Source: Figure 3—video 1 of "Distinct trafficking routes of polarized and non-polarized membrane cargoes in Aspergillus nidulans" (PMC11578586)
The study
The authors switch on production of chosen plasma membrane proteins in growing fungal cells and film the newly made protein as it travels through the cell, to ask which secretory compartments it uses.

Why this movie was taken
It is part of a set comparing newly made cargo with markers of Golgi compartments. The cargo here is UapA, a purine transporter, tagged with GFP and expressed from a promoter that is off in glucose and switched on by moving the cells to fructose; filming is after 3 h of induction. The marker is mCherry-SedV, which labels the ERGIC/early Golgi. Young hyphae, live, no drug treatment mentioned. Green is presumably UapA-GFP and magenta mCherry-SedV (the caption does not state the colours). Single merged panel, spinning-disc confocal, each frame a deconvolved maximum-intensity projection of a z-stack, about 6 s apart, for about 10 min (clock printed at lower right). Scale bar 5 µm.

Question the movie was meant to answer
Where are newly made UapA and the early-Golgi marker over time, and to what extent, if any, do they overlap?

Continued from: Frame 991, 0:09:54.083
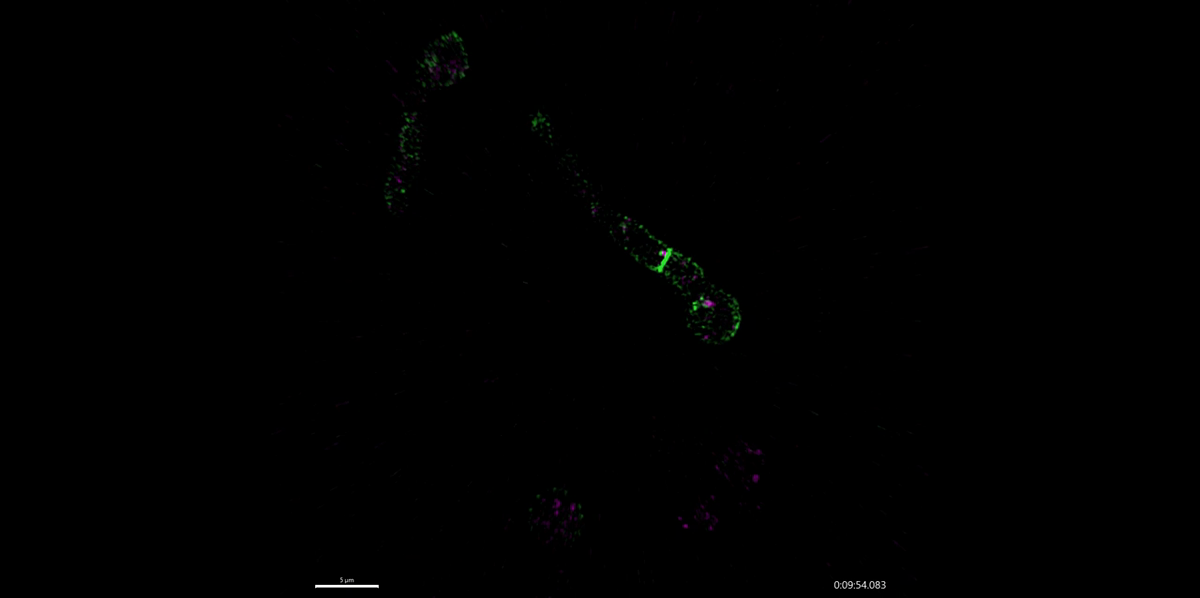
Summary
The germling makes UapA at the ER and delivers it to the plasma membrane, while SedV cisternae, the early Golgi, lie scattered through the cytoplasm. After 3 h of induction, much UapA is already at the surface. At 0:00 it caps the apex, outlines the flanks and fills the cytoplasm with fine puncta. SedV forms mostly separate bodies. Many rearrange within about 40 s, while others hold their sites for about a minute (distal tube, 3:55–5:12) or drift slowly.

At the tube base, the cell appears to build a septum. UapA marks one flank at 0:00 and both by about 0:30. From about 2:00 the two bands grow inward, nearly meet by 5:12, and close into a straight line at about 7:00, while the tube there stays about 2.4 µm wide. The apical cap is steady for nearly 5 min, then fades until 9:54 as the visible tip narrows and draws back, so the apex is probably leaving the imaged depth rather than losing UapA. The tip does not advance while it is well imaged. SedV also fades overall; in a neighbour it falls by about three quarters while UapA barely changes, so mCherry bleaching is likely.

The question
Partly answered. UapA lies mainly at the apex, flanks and septum and in cytoplasmic puncta, while SedV marks internal bodies. Most structures carry only one marker (0:00, 1:37, 7:48). A recurrent minority carry both, notably in the spore body (1:37, 5:12) and tipward of the septum (from about 6:35). A cluster near the neck shares both for tens of seconds, then largely separates by 9:54.

About 28% of SedV puncta carry UapA, against about 13% when the channels are shifted apart, so overlap exceeds simple chance superposition. The same measure finds no excess for UapA with a late-Golgi marker, or for the apical cargo SynA with SedV, in the companion movies. These are estimates from displayed, projected images. Close neighbours would still count, 6 s sampling can miss fast transit, and filming starts after much UapA has arrived. The movie supports a limited association with early-Golgi structures but does not prove passage. In other work, transporters reach the surface even when SedV is repressed [PMC7432044].

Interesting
1. UapA fills the septum from both edges in about 5 min, close to *Neurospora* septum ingrowth, about 5.5 min [PMC4011870]. I am fairly confident the septum forms here: tube width stays constant, so refocusing on an existing wall fits poorly. UapA spreading inward over an existing septum is less likely but possible. Film with a contractile-ring marker and a wall dye, and bleach the septum to test whether UapA arrives by local delivery or from the flanks.

2. UapA is concentrated at an apex that does not visibly advance, although *A. nidulans* transporters are usually spread evenly along the plasma membrane, septa included [PMC7432044]. It could be retained after earlier growth, or delivered and recycled while growth pauses. Confidence is low. Photobleach the cap with focus locked, block endocytosis, and check whether illumination stops growth.

3. SedV sites in the mid-tube and near the neck repeatedly gain and lose UapA (6:35–9:54). This could be cargo passing through, or UapA-containing ER exit sites or carriers alongside. Confidence is moderate that the association is real and low that it is passage. Image faster in single planes with a COPII marker, and use a synchronised early release of UapA.

